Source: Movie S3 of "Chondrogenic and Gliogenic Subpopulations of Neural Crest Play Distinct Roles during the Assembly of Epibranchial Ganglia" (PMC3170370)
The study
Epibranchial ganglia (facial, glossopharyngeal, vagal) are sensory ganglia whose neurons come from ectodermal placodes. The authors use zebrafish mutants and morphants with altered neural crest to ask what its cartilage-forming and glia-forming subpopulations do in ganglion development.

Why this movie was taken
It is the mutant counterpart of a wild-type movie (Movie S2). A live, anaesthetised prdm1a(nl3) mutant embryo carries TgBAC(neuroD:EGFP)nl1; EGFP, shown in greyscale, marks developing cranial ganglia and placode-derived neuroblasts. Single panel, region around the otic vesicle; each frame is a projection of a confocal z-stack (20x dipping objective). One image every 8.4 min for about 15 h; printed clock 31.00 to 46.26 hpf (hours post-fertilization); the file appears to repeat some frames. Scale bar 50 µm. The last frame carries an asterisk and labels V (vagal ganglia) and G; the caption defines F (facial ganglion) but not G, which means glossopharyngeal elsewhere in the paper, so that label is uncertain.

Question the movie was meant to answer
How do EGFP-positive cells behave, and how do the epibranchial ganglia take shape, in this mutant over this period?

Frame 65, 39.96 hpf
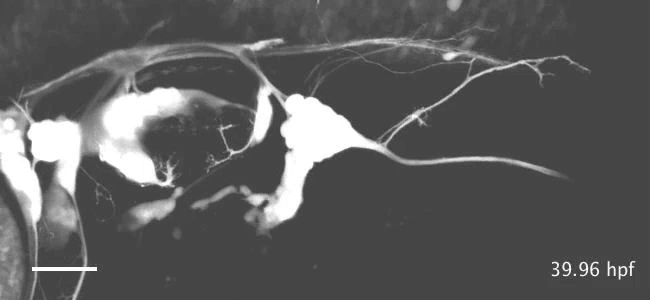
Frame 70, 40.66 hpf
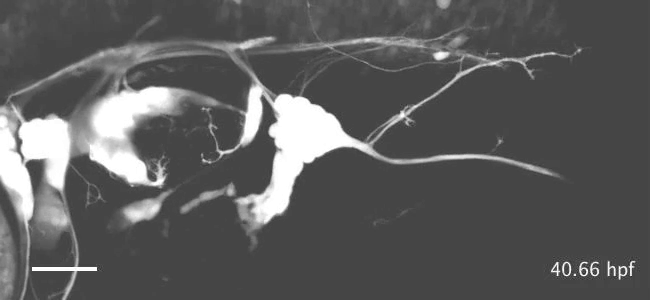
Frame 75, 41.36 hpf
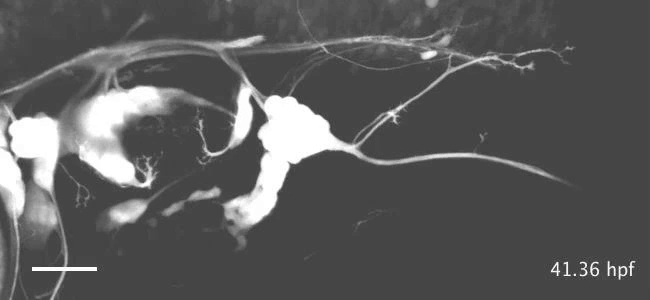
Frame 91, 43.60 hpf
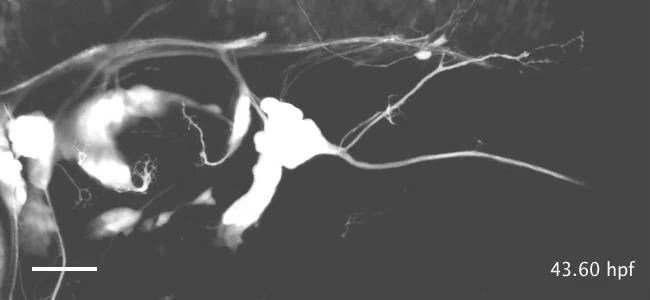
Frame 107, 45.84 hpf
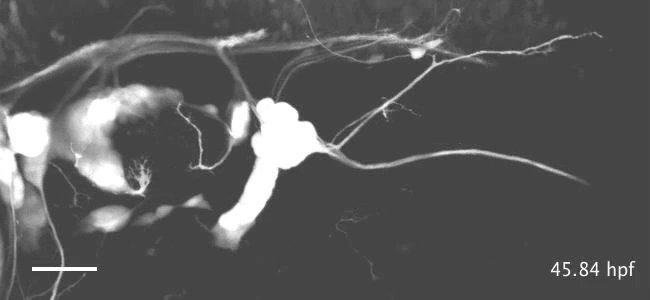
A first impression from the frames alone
Stray neurons touch and release both neighbouring ganglia, and one body appears to pass from the vagal edge to the chain. Seen: the dim neuron stretches toward the vagal cells and withdraws more than once. Around 40.1-40.7 hpf a rounded body detaches from the vagal edge and becomes continuous with that neuron. The chain ends close to V but unjoined. The chain lies roughly alongside the thin central process running from G toward the foot of the ear-facing strand. Known: neural crest is reported to help cranial ganglia condense. Inference: without a crest corridor, neuroblasts may use an existing axon as substrate and fail to commit to either ganglion, so ganglion membership would still be reversible at this stage. Overlap in the projection could mimic the exchange.

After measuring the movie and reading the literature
One cell leaves the vagal ganglion's edge
In the one mutant zebrafish embryo filmed, a single cell at the front edge of the forming vagal nerve ganglion appears to let go and join the small row of stray neurons beside it, whereas in the one normal embryo filmed at this age a similar in-between cell became joined to the ganglion.

First the limits: one event, one mutant embryo, a projection with a saturated ganglion. Depth and lineage cannot be tested, and no second prdm1a movie exists.

Epibranchial ganglia form as neuroblasts leave surface placodes, move up towards the ear and clump. In this mutant the vagal ganglion (V) becomes a thin column and a short string of cells remains between it and the cluster marked G. The first reader thought a body passed from V to that string.

The pixels support that narrow point. A knob appears on V's rostral finger at about 37.3 hpf. From 39.8 to 40.7 hpf its connection to V fades from 73 to 13 grey levels while its connection to the string rises from 12 to 48, crossing at 40.38 hpf. The string grows, by more than the free knob's signal, so the sum is not closed. It then parts at its other end, leaving a caudal triangle threaded to a rostral bead. Overlap remains possible, about one in four.

Other parts fail or are weak. The repeated tether is barely above background. Contact with G is not shown. The string does not lie on G's axon; a different cell does. The premise of a missing crest corridor is also doubtful: Fig. S1 shows glial crest between G and V in this mutant at 48 hpf, although arch crest is reduced.

What drives the release is open. I first thought V simply withdrew. Re-measured at fixed rows, V's edge moves only 2-9 pixels from G during release, while the knob moves 5-7 pixels nearer G; most of V's withdrawal comes later. Afterwards the knob keeps its distance from G for five hours and never returns, which gives no support for freely reversible membership.

In the one wild-type embryo of this age, a cell near G stretched towards V and became joined to it, from 0 to about 21 levels; no cell was seen leaving, by eye. So bridging is not special to the mutant. The outcome differs, one cell each. In the sox10 mutant a bud separates from one small ganglion and sits by the next, as its authors noted.

The paper reports the stray group and says V shows no sign of segmenting; it gives no origin for the group. Fixed larvae include fused or small V1 clusters at this site, V1 in 4 of 11, so the string may be a stunted V1. Detaching neuroblasts are known in the zebrafish ear ganglion.

Verdict: a probably real single event, a new example of known cell dissociation; the proposed mechanism is not supported. What remains new is a possible source for at least one stray cell.

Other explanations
1. Projection overlap: the body only lay over V. For: maximum-type projection, saturation, no z, signal gain not closed. Against: outgrowth from the finger, about 20 joined frames, lasting shape change and co-location with the chain. About 25%.
2. Active movement to the chain. For: 5-7 px approach towards G at release. Against: small (4-5 µm), then none for 5 h. About 25% as main cause.
3. Migration along G's axon because no crest corridor exists (first reader). Against: process separate and dorsal; a different cell rides it; and Fig. S1B shows foxd3-positive glial crest below the ear, between G and V, in prdm1a at 48 hpf, so the corridor is not simply absent. About 5-10%.
4. Reversible ganglion membership. For: 1 partner change. Against: 0 returns in 5 h, no G contact shown. About 10-15%.
5. Ordinary vagal segmentation with one or two cells. For: minor ganglia lie there in wild type. Against: in S2 rostral fingers stay attached at the frames inspected. About 35%; compatible with the best explanation.
6. Focus or stage drift. Hand-over f64-70 lies between the jumps. About 5%.

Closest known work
Nearest: PMC3170370 (source, opened). Same: reports the unattached cells in this movie and, in sox10 larvae at 3-4 dpf, cells 'dissociating from the ganglia'. Left as new: in prdm1a at 40 hpf, 1 cell that seems to join the stray group from V's edge.
PMC10651105 (passages opened): zebrafish ear-ganglion neuroblasts extend filopodia, two adjacent migrating cells can detach and move independently, and pioneers recruit them. Same: protrusion and detachment of neurod:EGFP cells. Differs: other ganglion, earlier, not from a formed ganglion to a neighbouring cluster.
PMC3229493, PMC3368431, PMC3866233, PMC9475207: openings seen in search only, not opened; integrin, Sprouty, Fgf and cadherin needs in ganglion assembly.

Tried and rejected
- Passive shedding as the clear cause: my first reading; the fixed-row re-test shows most withdrawal of V comes after release. Lowered from 55% to 35%.
- Strict conservation of brightness: the gain is about twice the free body's signal. Not claimed.
- Chain-G contact: not found.
- Missing crest corridor: contradicted for glial crest by Fig. S1B.
- Wild-type comparison: joining measured for 1 cell (cell dim, 20-36 levels, and seeds placed by eye); absence of leaving judged by eye, not tracked.
- Raw phase-correlation registration: unreliable early; distances to G used instead.
- Component counts at thresholds 8 and 20: unstable on merging.
- Searches for exchange between neighbouring ganglia: nothing closer.

